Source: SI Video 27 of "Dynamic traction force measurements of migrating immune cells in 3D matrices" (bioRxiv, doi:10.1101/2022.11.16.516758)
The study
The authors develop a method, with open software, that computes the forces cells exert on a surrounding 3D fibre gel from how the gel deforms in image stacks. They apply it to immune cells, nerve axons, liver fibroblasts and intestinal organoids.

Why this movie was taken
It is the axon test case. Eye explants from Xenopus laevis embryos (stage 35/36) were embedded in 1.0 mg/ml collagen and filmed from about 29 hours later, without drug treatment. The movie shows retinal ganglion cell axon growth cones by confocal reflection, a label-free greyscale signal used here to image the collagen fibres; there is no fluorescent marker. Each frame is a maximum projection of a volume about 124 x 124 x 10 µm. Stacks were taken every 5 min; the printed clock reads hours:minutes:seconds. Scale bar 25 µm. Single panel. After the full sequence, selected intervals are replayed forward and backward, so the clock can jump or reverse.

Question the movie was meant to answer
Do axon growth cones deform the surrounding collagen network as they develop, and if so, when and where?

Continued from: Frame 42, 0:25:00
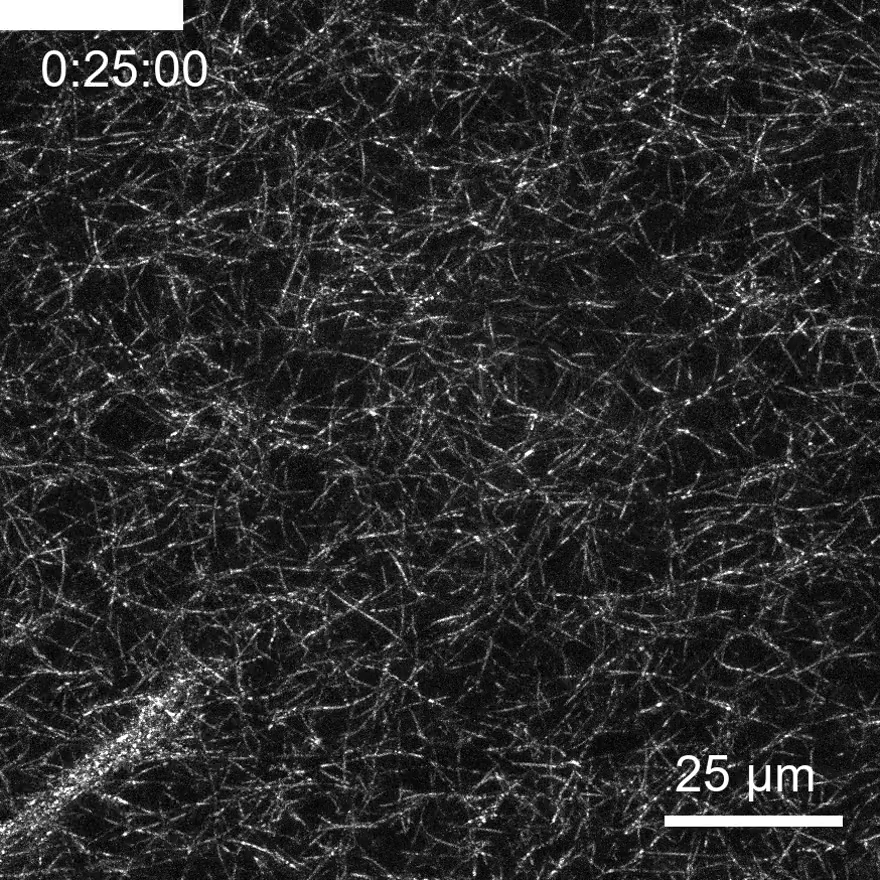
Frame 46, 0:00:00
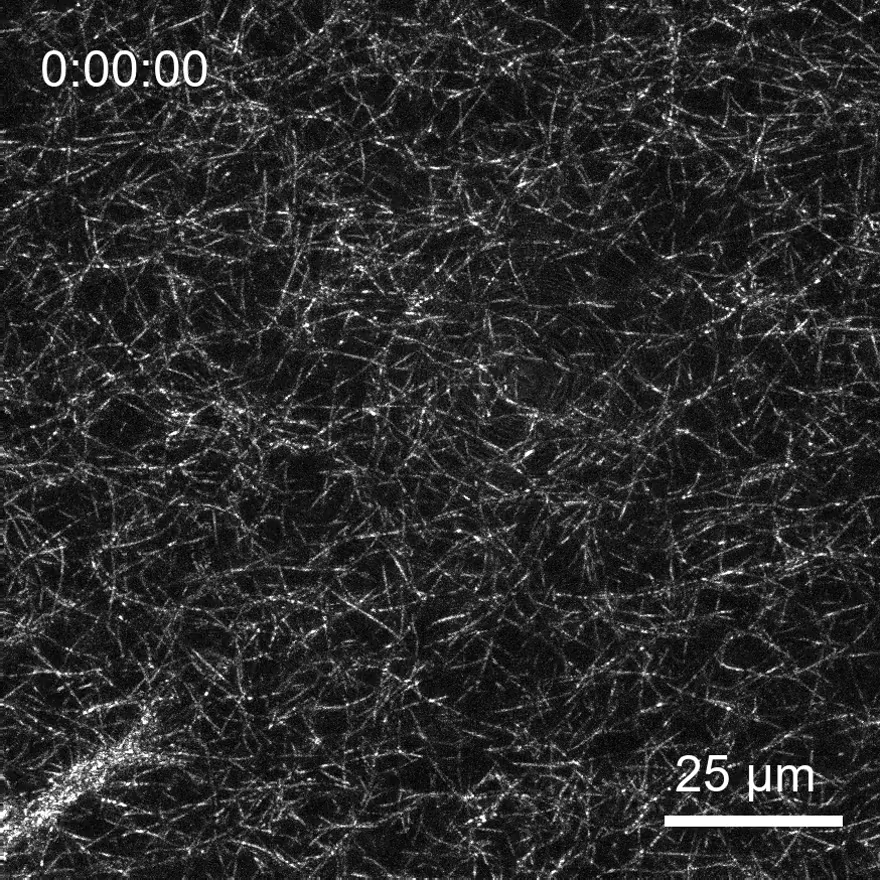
The growth cone has not withdrawn. The replay has returned to its starting state, so the shorter band and unfilled leading prong carry no information about retraction or elastic recoil in the collagen.

The pair shows that the pull is not only rearward from the front. On one side of the trailing bundle, fibres 10-30 µm behind the tip have moved forward and inward by about 0.1 µm each way by 0:25, while those ahead of the tip have moved back. Gel in front and gel behind are thus drawn toward each other across the growth cone, the pattern of a contractile dipole. The other side of the bundle shows no such forward draw.

At 0:25 an oblique segment also lies at the cone's leading edge, within about 1 µm of one of the two oblique fibres ahead of it at 0:00. If it is the same fibre, the granular body mostly covered the pair and did not haul it far. Its partner cannot be followed.

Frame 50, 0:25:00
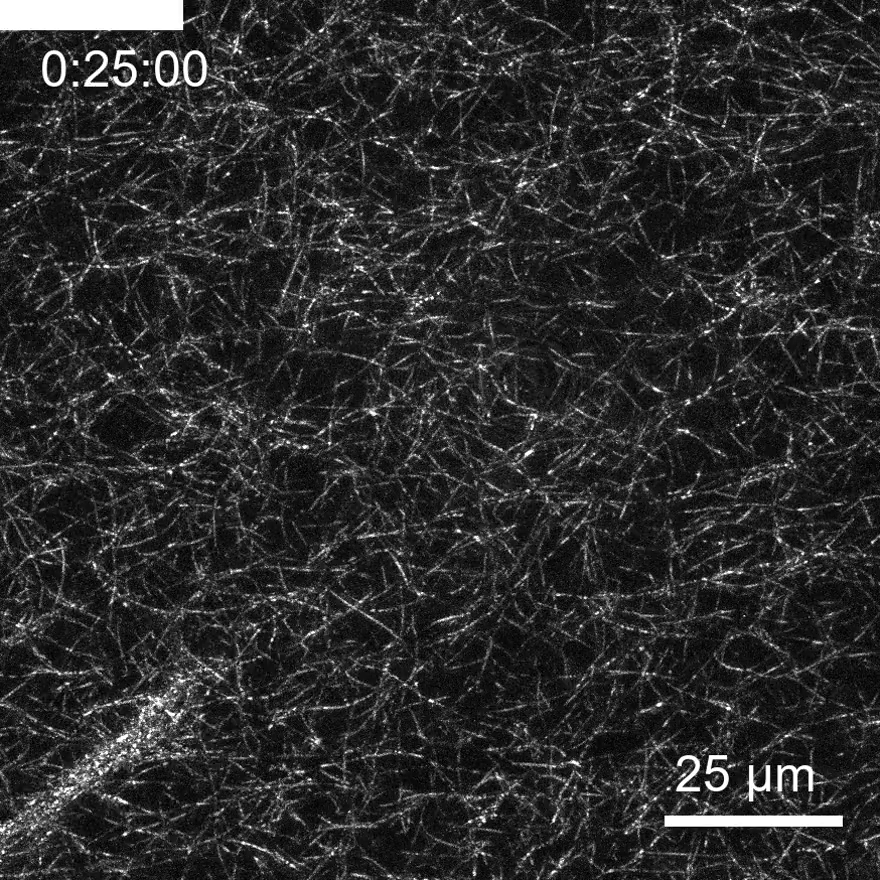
The growth cone has not made a further advance. This is the same first 25 min shown again, so it adds no independent sample of growth or pulling.

The pair does show more about how the cone widens. Granular material fills the leading prong and also the notch between the two prongs, turning a forked front into one broad body. Probably an actin-rich veil spreads between protrusions and cytoplasm and organelles then enter it, although a second growth cone arriving in the bundle could look the same.

This widening does not wedge the gel apart. Collagen on both flanks moves on average slightly inward, toward the broadening cone. The cone therefore probably expands into open pores of the mesh while gripping some of the fibres around it. The fibre on one flank and the bright collagen points beyond the other shift by no more than about 0.3 µm, so the grip is gentle. Fibres hidden beneath the granular body remain untested.

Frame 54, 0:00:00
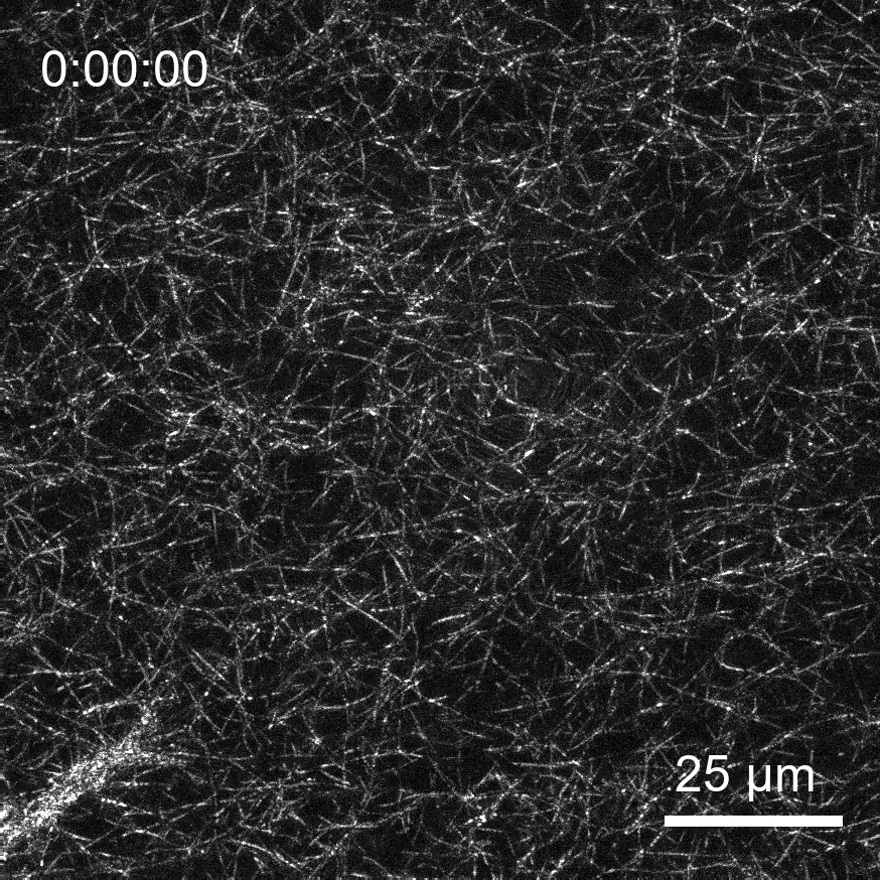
The growth cone has not withdrawn. The replay is back at its starting state, so the forked, shorter front shows neither collapse nor recoil of the collagen.

The collagen far from the axon offers a control, both for the pull and for the fibres lost from view at the front. Around sites tens of micrometres from the axon, fibres show no common movement toward any point between 0:00 and 0:25; the average is below 0.01 µm. The convergence on the cone therefore belongs to the axon and not to the gel settling or the stage moving.

Roughly 20 µm beyond where the tip will be, however, a curved fibre that is clear at 0:00 is fainter and more broken at 0:25, while a short fibre crossing near it keeps its place within a few tenths of a micrometre. Fibres can therefore fade without a cone touching them, probably through small depth or tilt differences that alter reflection. Loss of a fibre beside the cone is weak evidence of traction; the shared inward shift of fibres that remain visible is better evidence.

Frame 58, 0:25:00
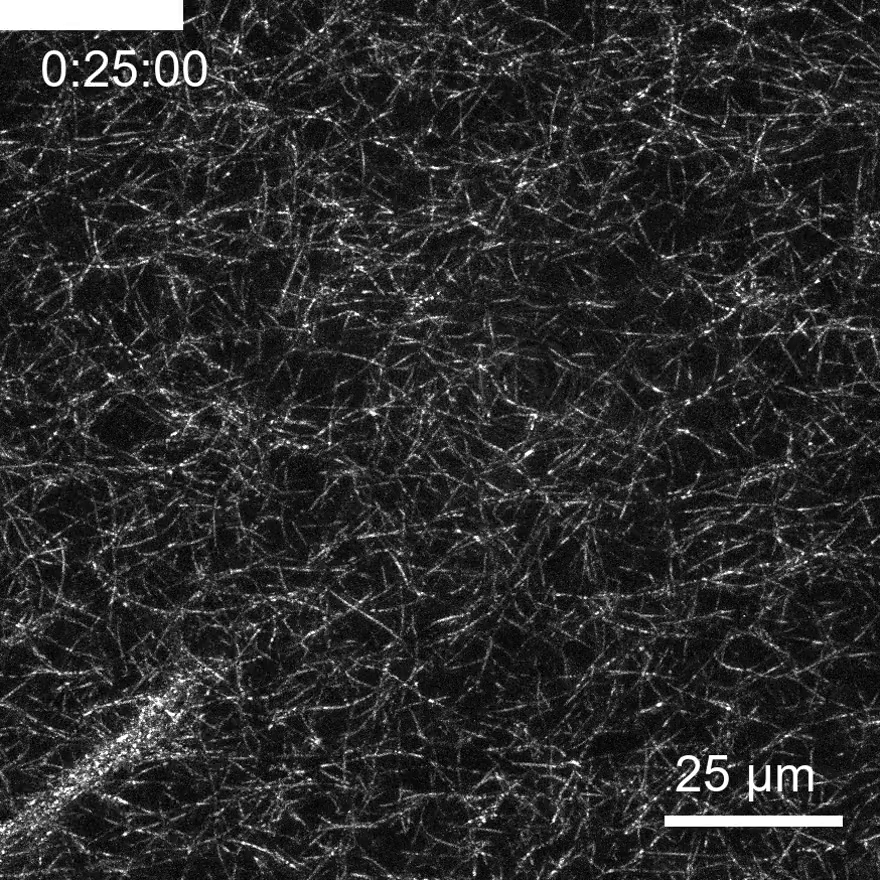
The growth cone has not made a new advance. This is the same first 25 min replayed, so the added length and breadth repeat the protrusion and filling already described and do not add a second sample.

One detail inside the cone bears on what it does to fibres it touches. Where granular material has filled the notch between the prongs, a small, bright, angular structure about 2 µm across stands out at 0:25, with no clear counterpart at 0:00. It could be a cluster of organelles or a membrane fold, or a short collagen segment that the cone has bent, tilted or drawn in; reflection cannot tell these apart. Drawn-in collagen would fit the weak inward pull on the surrounding fibres, but that pull moves traceable fibres by only tenths of a micrometre, so it does not require any fibre to be gathered inside the cone.

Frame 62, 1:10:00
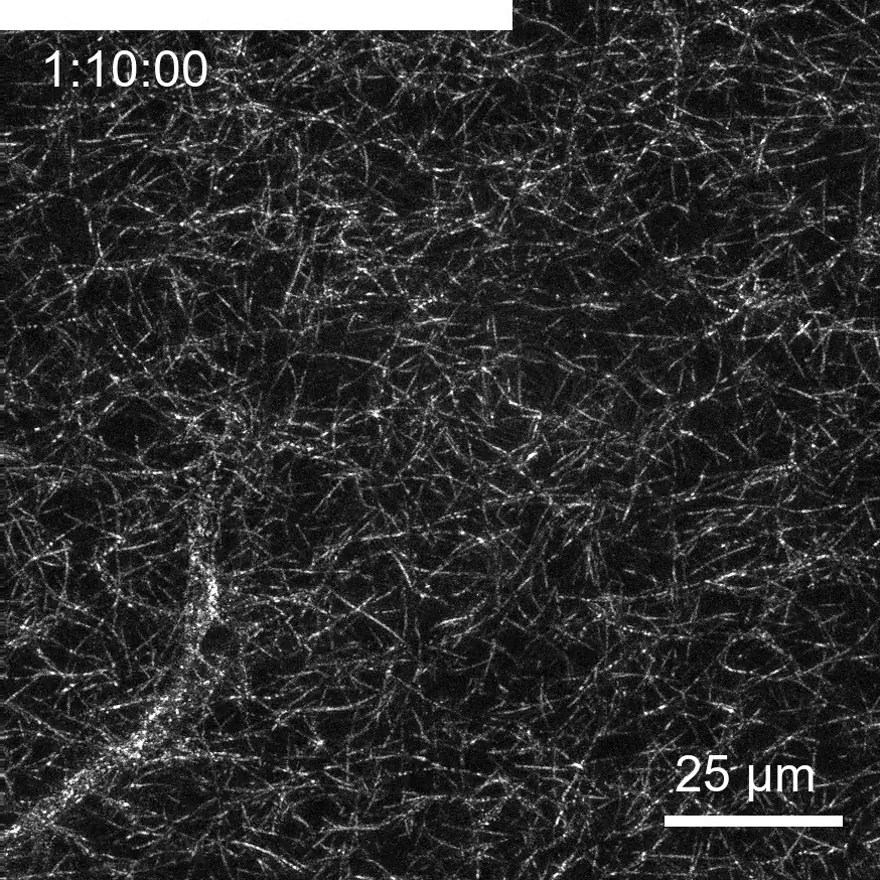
The clock jumps ahead 45 min, so the axon has not just made a sudden leap. The second replay probably starts here, at an already filmed stage of the turned axon. Since 0:25 its front has gained roughly 25-30 µm (about 35-40 µm/h). The new segment is well filled near the bend but beaded toward the tip, with a bright swelling behind it. The former broad front is now a dimmer, sparser shaft, consistent with cytoplasm and organelles moving on.

This allows a before-and-after test. Collagen far from the axon shares an offset of about 0.5 µm, an alignment difference or drift. With it removed, fibres around the new segment lie about 0.1 µm closer to it, those ahead of the tip by about 0.07 µm, while distant sites show no convergence. The axon thus leaves a slight inward draw where it turned, without visible compaction: a long fibre crossing the new path remains traceable on both sides. The flank fibre's visible outer end lies about 1 µm nearer the shaft, more than its neighbours move, so changed reflection probably contributes. The angular structure at the notch is gone, so cell contents are a likelier reading than permanently drawn-in collagen.

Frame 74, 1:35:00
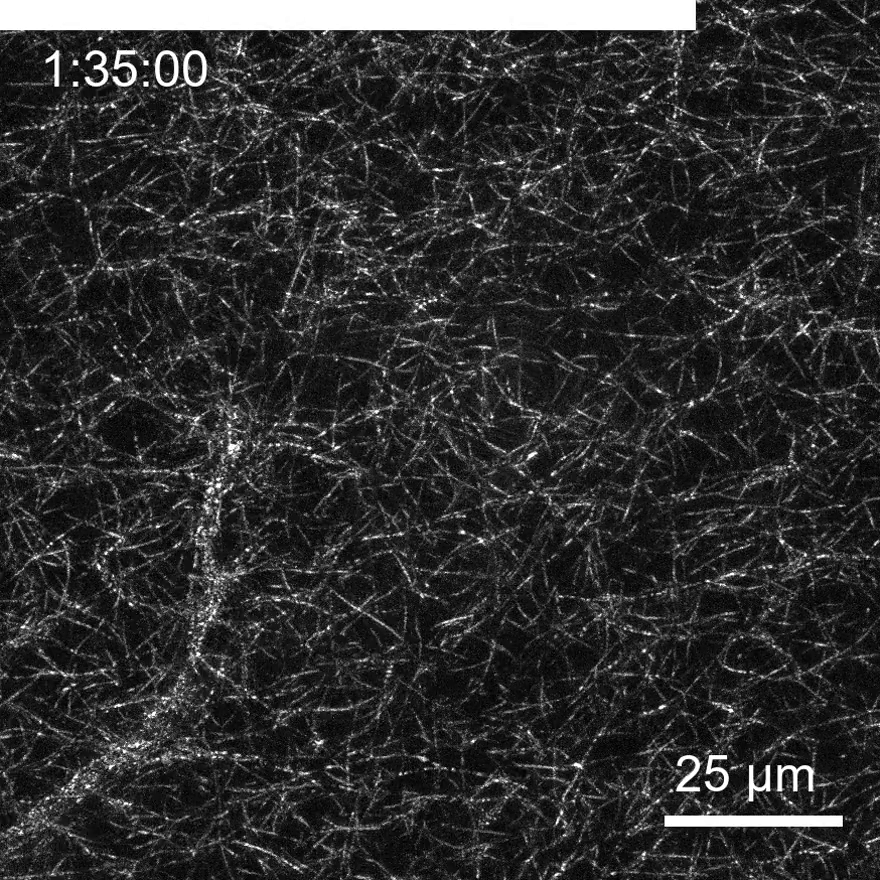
The axon is mostly filling the branch it has already chosen, and pulling the gel toward its tip as it does so. Between the replay's two endpoints its tip gains only about 5 µm, while the brightest material shifts roughly 20 µm forward, from the swelling behind the beaded segment to just behind the tip. The beads merge into a more continuous band and the shaft near the old bend becomes slimmer and dimmer. This is probably organelles and cytoplasm moving forward as the shaft consolidates, although a follower growth cone could also carry the brightness forward. Fine, faint projections remain at the side-branch site.

The collagen responds by converging on the tip: about 0.1 µm on average within 15 µm, about 0.05 µm at 20-30 µm. Fibres ahead move back and those on both flanks move inward. This pull is as large as that of the first 25 min although the axon advances only half as far, so pulling and net extension are not proportional here. The cone may be loading its adhesions, or slipping less, while it stalls.

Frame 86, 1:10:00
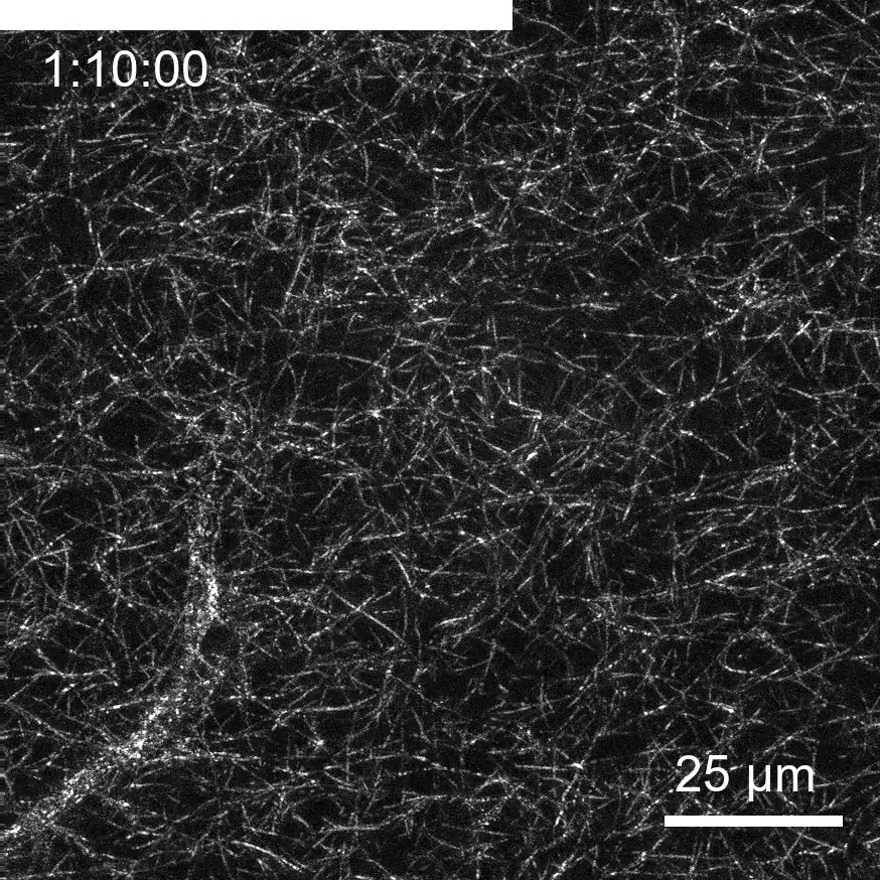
The axon has not retracted: the replay is back at its 1:10 state, so the unfilled beaded tip and thick shaft precede the filled tip and slim shaft seen at 1:35, and show no recoil of the gel.

The pair shows what the slimming shaft leaves behind. At 1:10 granular axon material spreads around the small pore just beyond the bend and partly covers an oblique fibre below it. By 1:35 that material is mostly gone and the fibre stands clear from the shaft outward. The piece traceable at 1:10 lies on nearly the same line, so the fibre was probably uncovered rather than hauled in, although a tilt that strengthens reflection could also make it clearer.

Alongside this part of the shaft the gel is not drawn in symmetrically. Fibres on both sides shift by less than 0.1 µm in the same direction, toward the side on which the branch forms. The inward pull is clear around the tip, so the growth cone and not the slimming shaft is probably the main puller.

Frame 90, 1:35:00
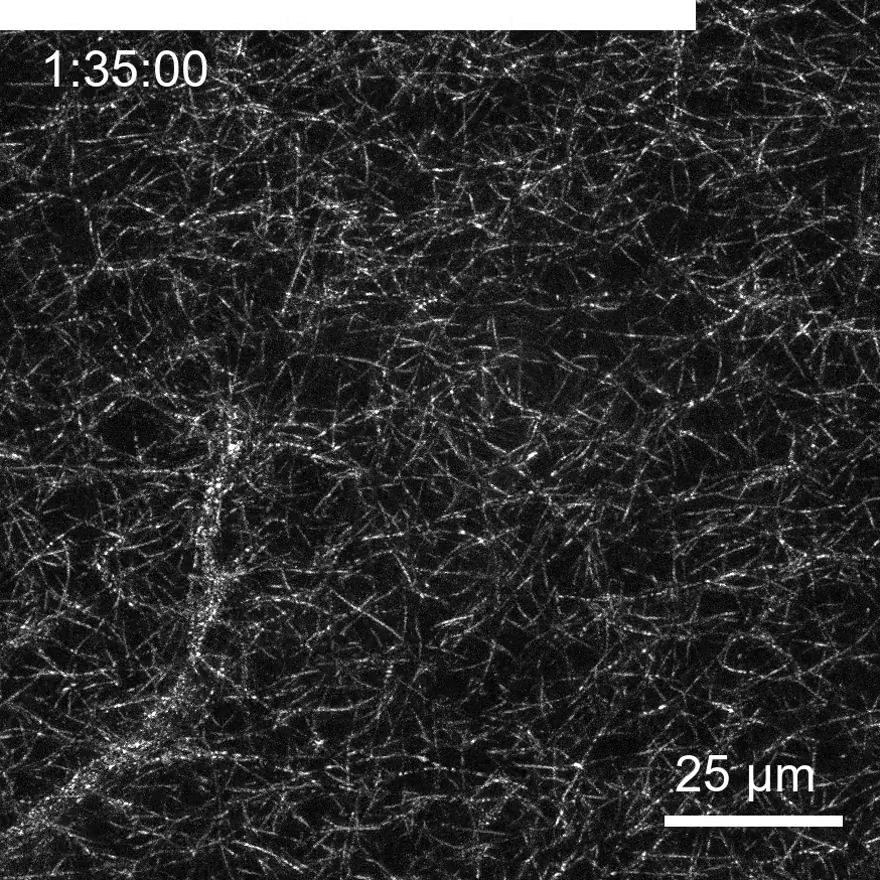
The axon has not grown anew: these are the same 25 min of filling and slimming, so they add no second sample.

The pair does suggest where the side branch starts. At 1:35 a flared base with fine projections stands where the bright swelling sat at 1:10, and one projection lies on the line of a collagen fibre already running outward from that spot. The branch may therefore be using an existing fibre as a guide, although part of this streak could be the fibre itself, uncovered as the swelling thinned.

If the process grips that fibre, it does not reel it in: collagen on the branch's side of the shaft shifts slightly outward, by about 0.07 µm, while the kinked fibre and its neighbours on the opposite flank shift by a similar amount toward the shaft. A process pushing outward, or tension passing across the shaft, could each give this. The net inward pull in this interval belongs to the leading tip. The inner ends of fibres beside the shaft are too overlapped to judge.

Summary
Retinal ganglion cell axons extend through collagen behind growth cones that pull weakly and intermittently. Actin-driven protrusion probably explores, and cytoplasm, organelles and microtubules then fill the chosen path; none of these is labelled here.

- 0:00-0:25: the forked front advances about 10 µm and fills into one broad body, drawing nearby collagen inward by about 0.1 µm.
- 0:35-1:00: after a brief stall it sends a thin, beaded process roughly 45-50° off its old axis, with a pull at 0:35-0:40. The gel at the bend springs back at 0:55-1:00.
- To 1:25: this branch fills and extends, while a bright swelling behind its tip sends out a side process.
- 1:25-1:40: extension nearly stops. The strongest pull of the movie comes at 1:25-1:30, as bright granular material appears behind the tip and moves distally. The side process splays, fades and reappears as a stub.
- To 2:00: the side branch regrows, partly withdraws and regrows, the main tip fans out, and the gel is alternately drawn in and released.

The total gain is roughly 45-50 µm in 2 h. Later clock jumps replay 0:00-0:25 and 1:10-1:35; they are not retractions or independent samples. A bundle with follower growth cones could explain some of the branching and filling.

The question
Yes, the growth cone deforms the collagen, but only slightly. Once stage drift is removed, fibres ahead of the cone move back and those on its flanks move inward. The shift averages about 0.1 µm within 15 µm of the tip over each replayed interval, falls to 0.04-0.05 µm at 20-30 µm, and is near 0.01 µm or less around distant sites. Where: the pull centres on the growth cone and, late on, between the main tip and side branch. When: mainly 0:05-0:15, 0:20-0:25, 0:30-0:40, 1:00-1:05, 1:25-1:30, 1:45-1:50 and 1:55-2:00, with quiet spells or partial releases between. Over 2 h a net inward draw of about 0.16 µm remains near the axon, without visible compaction. These are averages in a projection: fibres hidden under the axon, movement in depth and total force are not measured. There is no drug-relaxed state to define zero force.

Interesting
1. Pulses of pulling, not tied to speed (1:25-1:30). The strongest pull comes while the tip hardly advances. Confidence is good for the pull, moderate for its size, because focus shifted then, and low for the cause. Rat sensory growth cones also show fluctuating, inward traction, with shorter-lived local peaks (PMC4624864). Faster imaging with labelled myosin II and actin, with and without blebbistatin, would test whether contraction or adhesion grip sets the pulses.

2. Turning by branch selection (0:35-1:00). The axon sends out a new process and fills it while competing protrusions shrink and the gel at the bend recoils. Loss of grip may accompany the losing branches, and microtubule capture may decide the winner. I am fairly confident of the sequence, but not of the cause. Image labelled actin, microtubules and adhesions, and test low-dose microtubule inhibitors.

3. A side branch that reuses its path (1:15-2:00). It fades and regrows along one line while the gel is pulled and released in step with its extension and withdrawal. It may have a persistent base guided by a collagen fibre. Confidence is moderate for the reuse and low for the guidance and the coupling. Sparse membrane labelling would separate branches from follower axons; aligned versus random collagen would test guidance.

